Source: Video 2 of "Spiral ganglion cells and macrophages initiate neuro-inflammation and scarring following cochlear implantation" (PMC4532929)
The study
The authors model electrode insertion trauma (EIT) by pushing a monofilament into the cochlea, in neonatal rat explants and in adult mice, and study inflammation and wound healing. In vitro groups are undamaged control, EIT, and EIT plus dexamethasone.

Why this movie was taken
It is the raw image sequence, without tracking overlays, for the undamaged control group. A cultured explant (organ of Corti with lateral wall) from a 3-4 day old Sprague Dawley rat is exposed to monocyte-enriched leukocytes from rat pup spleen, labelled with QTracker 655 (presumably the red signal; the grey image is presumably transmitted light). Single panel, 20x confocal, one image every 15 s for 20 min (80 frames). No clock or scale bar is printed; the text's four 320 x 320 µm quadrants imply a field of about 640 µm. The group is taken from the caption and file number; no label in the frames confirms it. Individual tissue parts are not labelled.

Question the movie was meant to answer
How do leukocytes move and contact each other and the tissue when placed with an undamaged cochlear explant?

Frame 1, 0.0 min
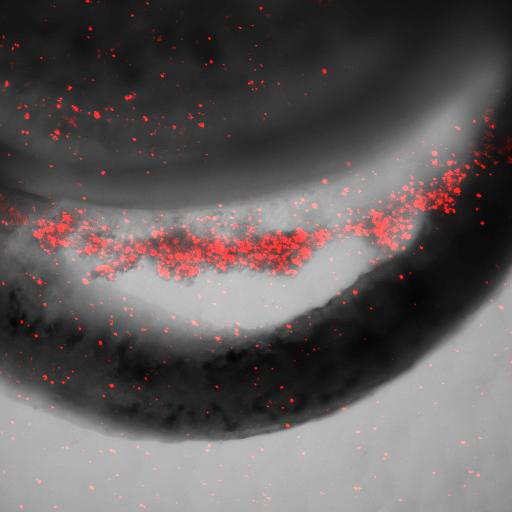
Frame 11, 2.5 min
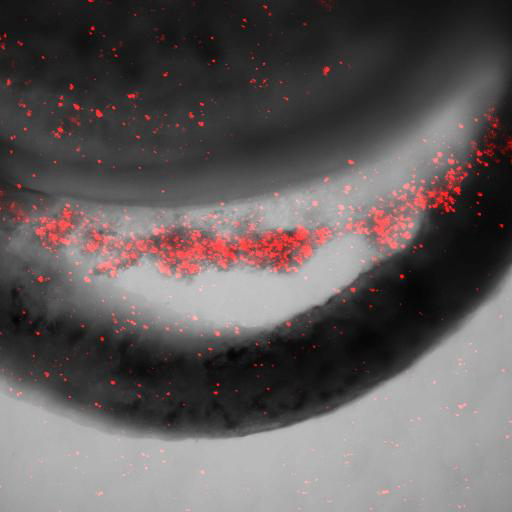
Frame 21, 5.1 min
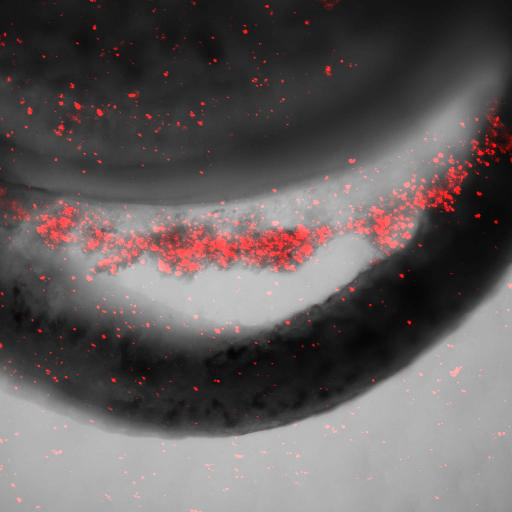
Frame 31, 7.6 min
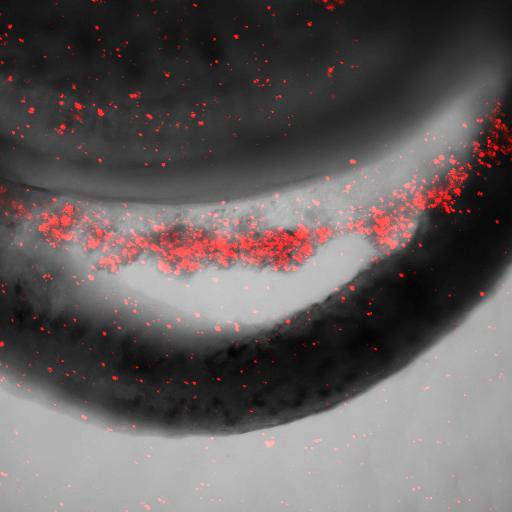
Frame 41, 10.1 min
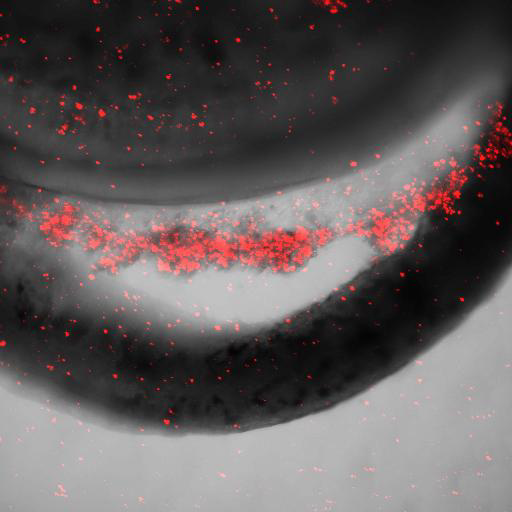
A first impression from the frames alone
The outer tissue moves inward steadily and unevenly, as if the arc were bending or rotating. Frames: settled leukocytes serve as tissue markers. Read roughly from the close-ups, cells on one limb move about 25 µm by 20 min, inward and along the arc. A pair near the middle of the gap margin moves only about 14 µm, almost purely inward. One limb cell keeps nearly the same pace in each quarter of the movie, a little over 1 µm/min, with no clear slowing. Inference: uneven displacement excludes simple stage drift. The steady pace fits an exponential relaxation after dissection less well, unless that relaxation is slow. Active contraction by fibrocytes or cut-edge cells, curling of the explant, detachment from the support, or slow tilt could each produce it. Established knowledge: spiral ligament contains fibrocytes with contractile proteins, and cultured explants can contract. Such movement would add false displacement to leukocyte tracks.

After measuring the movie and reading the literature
Cochlear tissue itself turns and shortens during filming
Over 20 minutes one piece of cultured rat cochlea turns by about one and a half degrees and its outer wall looks about 4-5% shorter along its length, so an immune cell merely stuck to it would appear to travel roughly 4-25 micrometres without crawling.

What cannot be decided comes first. One focal plane of one undamaged explant cannot separate contraction from curling or tilt, and no fixed or drug-treated explant was filmed. The cause is therefore untested.

The movement is real. All 109 accepted patches on the outer arc move inward. The left limb travels about 20 px (25 µm at 1.25 µm/px), the middle 11.5 px (14 µm) and the right end about 4 px, matching the first reader. The µm values could be 27% larger, because Movie 1's scale bar disagrees with the quadrant size. The left limb is nearly steady, but the right end does about half its motion early and whole-field rotation slows.

Neither stage drift nor a rigid turn suffices. A turn of about 1.5 degrees plus 4% shrinkage predicts held-out parts of the arc to 2.5 px, against 6.8 px for rigid motion. Synthetic sequences show that the tracker does not invent shrinkage. The robust part is shortening along the arc, in 4 of 4 disjoint windows. Shortening across the arc is not significant in any of the four. 'Rotating' is thus supported; in-plane 'bending' is not, since local rotation shows no trend.

Several measurements favour a tilt component. The left limb blurs while the right end and inner tissue sharpen. The inner tissue fits one-axis shortening better than uniform shrinkage, and the clump does not distinguish them well. The arc and inner tissue shorten along different directions, so one flat tilting body cannot explain both, but separate pieces could tilt separately.

Both other raw movies also show tissue motion (2 of 2). The EIT tissue shifts and turns about 2 degrees without area loss; only 2 of 4 measured DXM pieces lose area. This speaks against a general contraction. Loose explants are the simplest common factor, but that is inference. Published protocols attach such explants until they cannot be moved. Fibrocyte contractility is known in gels, untested here.

There is one practical caution. The paper measures distance from first to last position and describes no correction. In the EIT movie, 95 of 114 tissue patches move at least 14.48 µm, the reported mean leukocyte distance in that group. In DXM it is 24 of 109. Cells stuck to this one EIT specimen would show distances of that size. Which explants and cells the authors tracked is unknown, and the reported control-EIT difference (97 vs 14 µm) is too large to come from this drift.

I rate it a real, ordinary sample-movement effect.

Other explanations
1. Stage or focus drift alone, about 2%: an equal shift leaves 6.5 px rms; blur alone gave no displacement. It contributes, mainly in the first quarter.
2. Rigid in-plane rotation alone, about 2%: leaves 5.8 px, 6.8 on held-out blocks; synthetic rotation returned no shrink.
3. Tilt of rigid pieces alone, about 18%: for - focus changes, and a one-axis model is only modestly worse on the arc (2.65 vs 2.13 px) and better on inner tissue. Against - shortening along the arc is similar in 4 of 4 windows over 88 deg, and the best one-axis directions of arc (near horizontal) and inner tissue (near vertical) differ, so one flat body tilting cannot give both. Separate or deep pieces tilting are not excluded.
4. Active contraction by fibrocytes or cut-edge cells as main cause, about 10%: for - shortening along the arc; type III fibrocytes contract gels (reported). Against - inner tissue loses area too (0.92), EIT does not (1.01), and no perturbation was done.
5. Osmotic or thermal shrink after the change to PBS + 2% FBS as main cause, about 8%: the change is stated; no temperature or osmolarity record was found, and the passive-shrink share overlaps the best explanation.

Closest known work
Nearest opened: PMC6509234, neonatal inner ear explants are attached to a membrane and after a few hours can no longer be moved. Same preparation family; no displacement or strain measured in the passages read.
PMC8964888 (opened) cites Kelly et al. 2012: type III cochlear fibrocytes exert contractile forces on collagen gel. Same candidate cell; isolated cells, not an explant. Kelly 2012 was not found in the search and was not read.
PMC7653186 (opened): names type III fibrocytes 'tension fibroblasts'; no explant deformation in the passages read.
PMC13368927 (search result only): curling and swelling of cartilage explants as a confounder.
PMC11355451 and PMC5559509 (search results only): general drift and motion correction.
Left as new: only the size and pattern of movement in these three explants, and that it is comparable to one reported cell distance.

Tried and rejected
Unfiltered patch fits were noisy (all-field rigid 8.3 px rms), so forward-backward and neighbour filters were added. That thinned the left limb, so arc patches were reselected with a step limit. Isotropic shrinkage as a proven fact was withdrawn: shortening across the arc is not significant in any of 4 windows. A claim that one-axis tilt is excluded was also withdrawn; it fits the inner tissue better. Edge blur as the source of motion was rejected. Matching Movie 1 frames to Movie 2 was inconclusive. One run failed and one returned nothing.

